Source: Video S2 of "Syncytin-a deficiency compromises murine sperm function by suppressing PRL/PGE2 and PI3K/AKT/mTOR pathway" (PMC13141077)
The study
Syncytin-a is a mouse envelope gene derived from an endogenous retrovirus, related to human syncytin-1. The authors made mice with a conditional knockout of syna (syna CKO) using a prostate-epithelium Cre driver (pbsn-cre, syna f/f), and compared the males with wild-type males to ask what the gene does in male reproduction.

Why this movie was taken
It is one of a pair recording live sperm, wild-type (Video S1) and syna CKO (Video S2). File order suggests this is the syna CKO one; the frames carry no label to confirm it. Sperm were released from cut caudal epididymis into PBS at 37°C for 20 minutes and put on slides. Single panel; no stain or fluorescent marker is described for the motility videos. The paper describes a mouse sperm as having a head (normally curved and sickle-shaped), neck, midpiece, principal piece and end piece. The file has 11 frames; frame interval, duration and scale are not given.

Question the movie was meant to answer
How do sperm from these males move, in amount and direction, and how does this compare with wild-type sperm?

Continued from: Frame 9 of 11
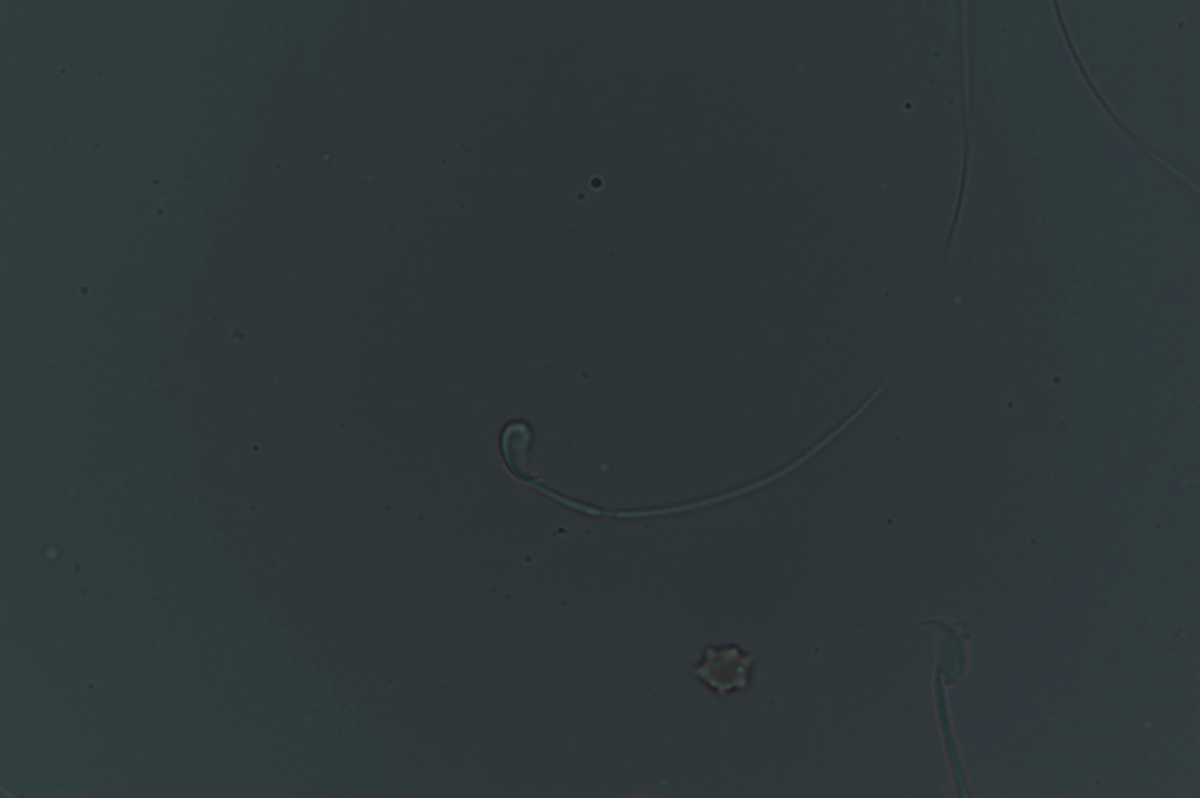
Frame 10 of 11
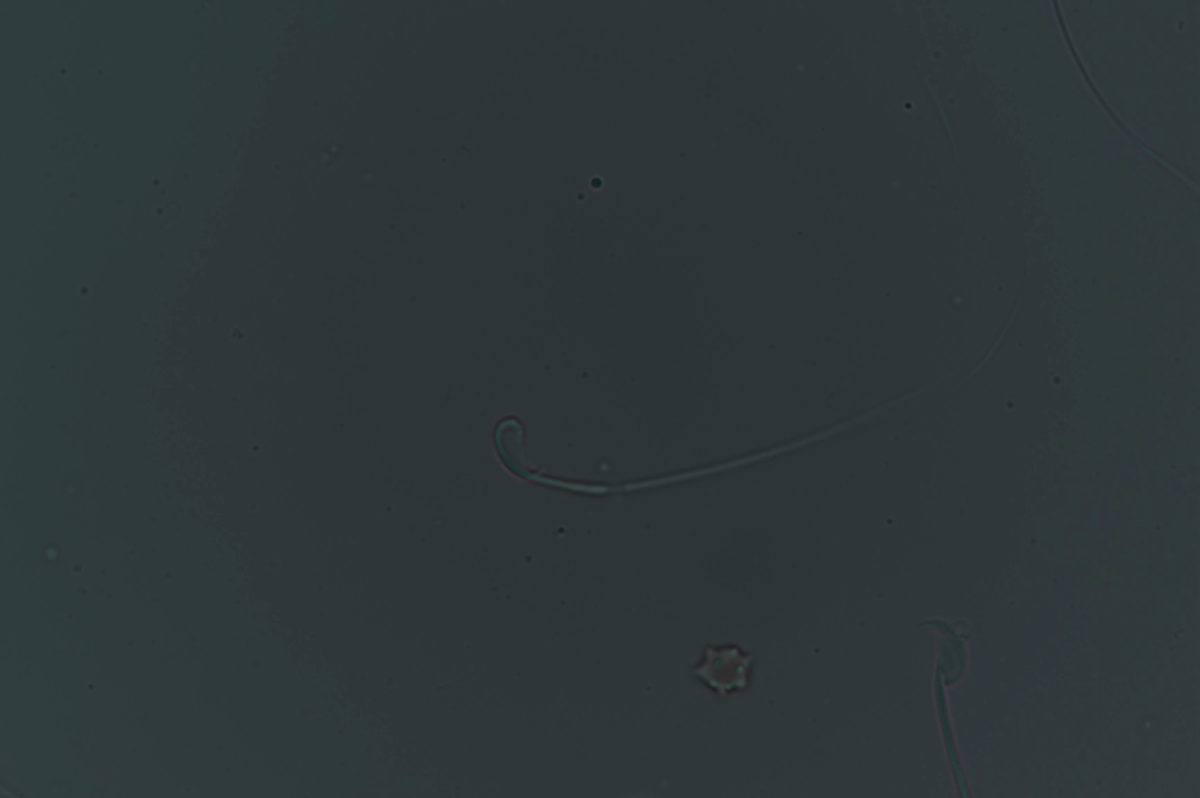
The central sperm is repeating frame 7's unbending: its front half straightens while curvature gathers in the distal tail, as expected if dynein-driven sliding passes tipward along the axoneme. The front principal piece swings inward by nearly half a head length. Beyond a pivot past mid-length, the tail sweeps outward by more than a head length into a tight bend, about nine head lengths behind the neck as in frame 7 but sharper. The end region leans back inward, although a faint stretch interrupts the trace.

The midpiece recoils, its rear swinging inward by roughly 15 degrees around an almost stationary neck. The head tilts slightly the same way but gains almost no ground.

The front has now alternated between curved and nearly straight several times without bending clearly to the other side; the only plain reverse bend so far was in the distal tail in frame 3. This favours an asymmetric beat, though sparse sampling cannot give its frequency or exclude a missed reverse stroke. The hooked neighbour and third flagellum remain still.

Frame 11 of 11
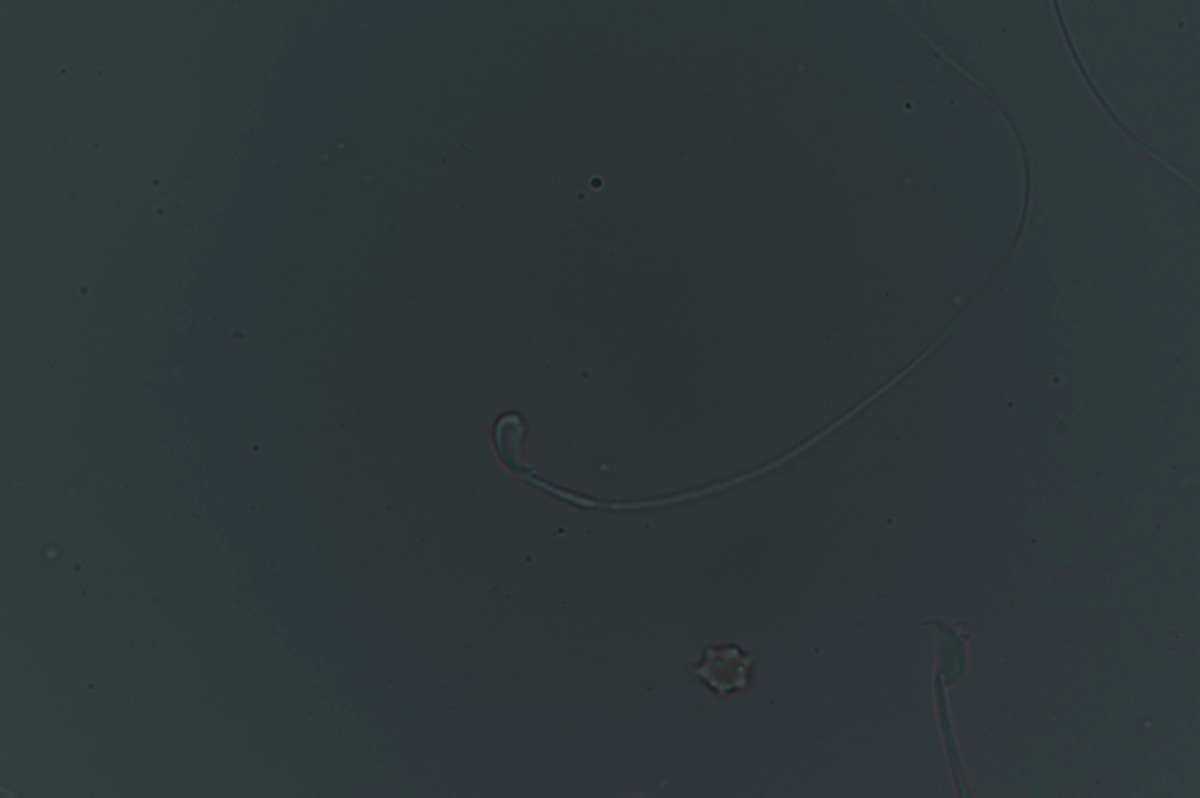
The central sperm has begun another stroke: its front half rounds from nearly straight into a fresh bend, probably as dynein sliding re-engages on one side of the axoneme. The midpiece's rear swings outward around an almost stationary neck, reversing frame 10's recoil. Farther out, a strong arc now lies about eleven head lengths behind the neck, some two nearer the tip than frame 10's tight bend. It is joined to the front bend by a nearly straight stretch, as expected if an older bend travels tipward while a new one forms.

The front was nearly straight in frames 2, 4, 7 and 10 and rounded in the others. From frame 4 on this suggests a repeat of three frames, but the earlier gap was two, and sampling could disguise the true rate. Both main bends curve the same way.

This sperm is motile but, after early headway, mostly rocks and turns. The hooked neighbour and third flagellum never visibly beat. Two still cells and one mover, without a confirmed genotype, cannot establish a syncytin-a effect.

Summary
A mouse sperm swims by dynein-driven microtubule sliding, which sends bends along the flagellum. The frames carry no clock, so times are frame numbers. The central sperm beat throughout and went through two phases. In frames 1–4 its neck advanced about 1.7 head lengths, head first, past stationary debris. In frames 4–11 it moved little more than one further head length, mostly sideways toward the inside of its flagellar curve. The midpiece turned about 40–45° overall, mainly before frame 6, with back-and-forth yaw superimposed. The front of the tail was nearly straight in frames 2, 4, 7 and 10 and rounded in the others. Each time it straightened from frame 4 on, a distal bend lay about nine head lengths behind the neck, and one frame later about eleven, consistent with tipward travel. Curvature mostly faced one side, but in frame 3 the distal tail made a strong reverse bend, giving an S. The one-sided front probably explains the turning, although sparse sampling could hide reverse strokes. The hooked neighbour and third flagellum never visibly beat, and the still surroundings rule out drift.

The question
The movie answers partly. One sperm was motile, and two others showed no beating in the parts visible. The mover made clear forward headway only in frames 1–4; afterwards it mostly turned and rocked. In all it ended about two head lengths from its start, at roughly a third of a head length of path per frame. In the paper's companion recording, probably the wild-type one and shown at a similar magnification, a hooked sperm crossed the field: about eleven head lengths net in seven intervals, or some two per frame, with clear S-shaped bends (frames 6, 8, 10 and 11). If both movies share a frame interval, which is not stated, this sperm's path was about six times slower. That fits the authors' caption, which says knockout motility is reduced and its direction irregular. It remains a comparison of single cells whose genotypes are inferred from file order; it gives no motile fraction. Plain PBS, contact with glass and damage during release could also immobilise cells or make them turn, although in other work only about 7% of epididymal mouse sperm stuck to glass, in a different medium (PMC4440731). The movie is compatible with a knockout motility defect but cannot establish one.

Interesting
1. The dominant bend appears to face the hook side of the head (frames 6, 9, 11). In hyperactivated mouse sperm, pro-hook and anti-hook bends are reported to follow different calcium signals (PMC4440731); whether this holds for basal beating in PBS is unknown. Confidence is low to moderate, because the hook is seen obliquely. High-speed imaging with a calcium indicator, with and without bicarbonate, would test it.

2. A contrast break or kink lies 1.3–1.4 head lengths behind the neck in every frame, nearer than the usual midpiece end. The hooked neighbour shows no such break in the nearly two head lengths visible, nor does the companion movie's sperm over its front tail in frame 10. Its fixed place suggests a local thinning of the mitochondrial sheath or a short midpiece; optics remain possible. Confidence is moderate that it is a feature of this cell, low for its cause. Mitochondrial staining and electron microscopy in both genotypes would test it.

3. The head changed to a crescent only in frame 2, then stayed club-like while forward headway faded. In other work, mouse sperm that roll turn an asymmetric beat into a straight averaged path, whereas non-rolling ones circle (PMC4354980). Reduced rolling near glass could therefore have favoured turning. Confidence is low. Imaging in deeper chambers or with three-dimensional tracking would separate surface effects from a flagellar defect.

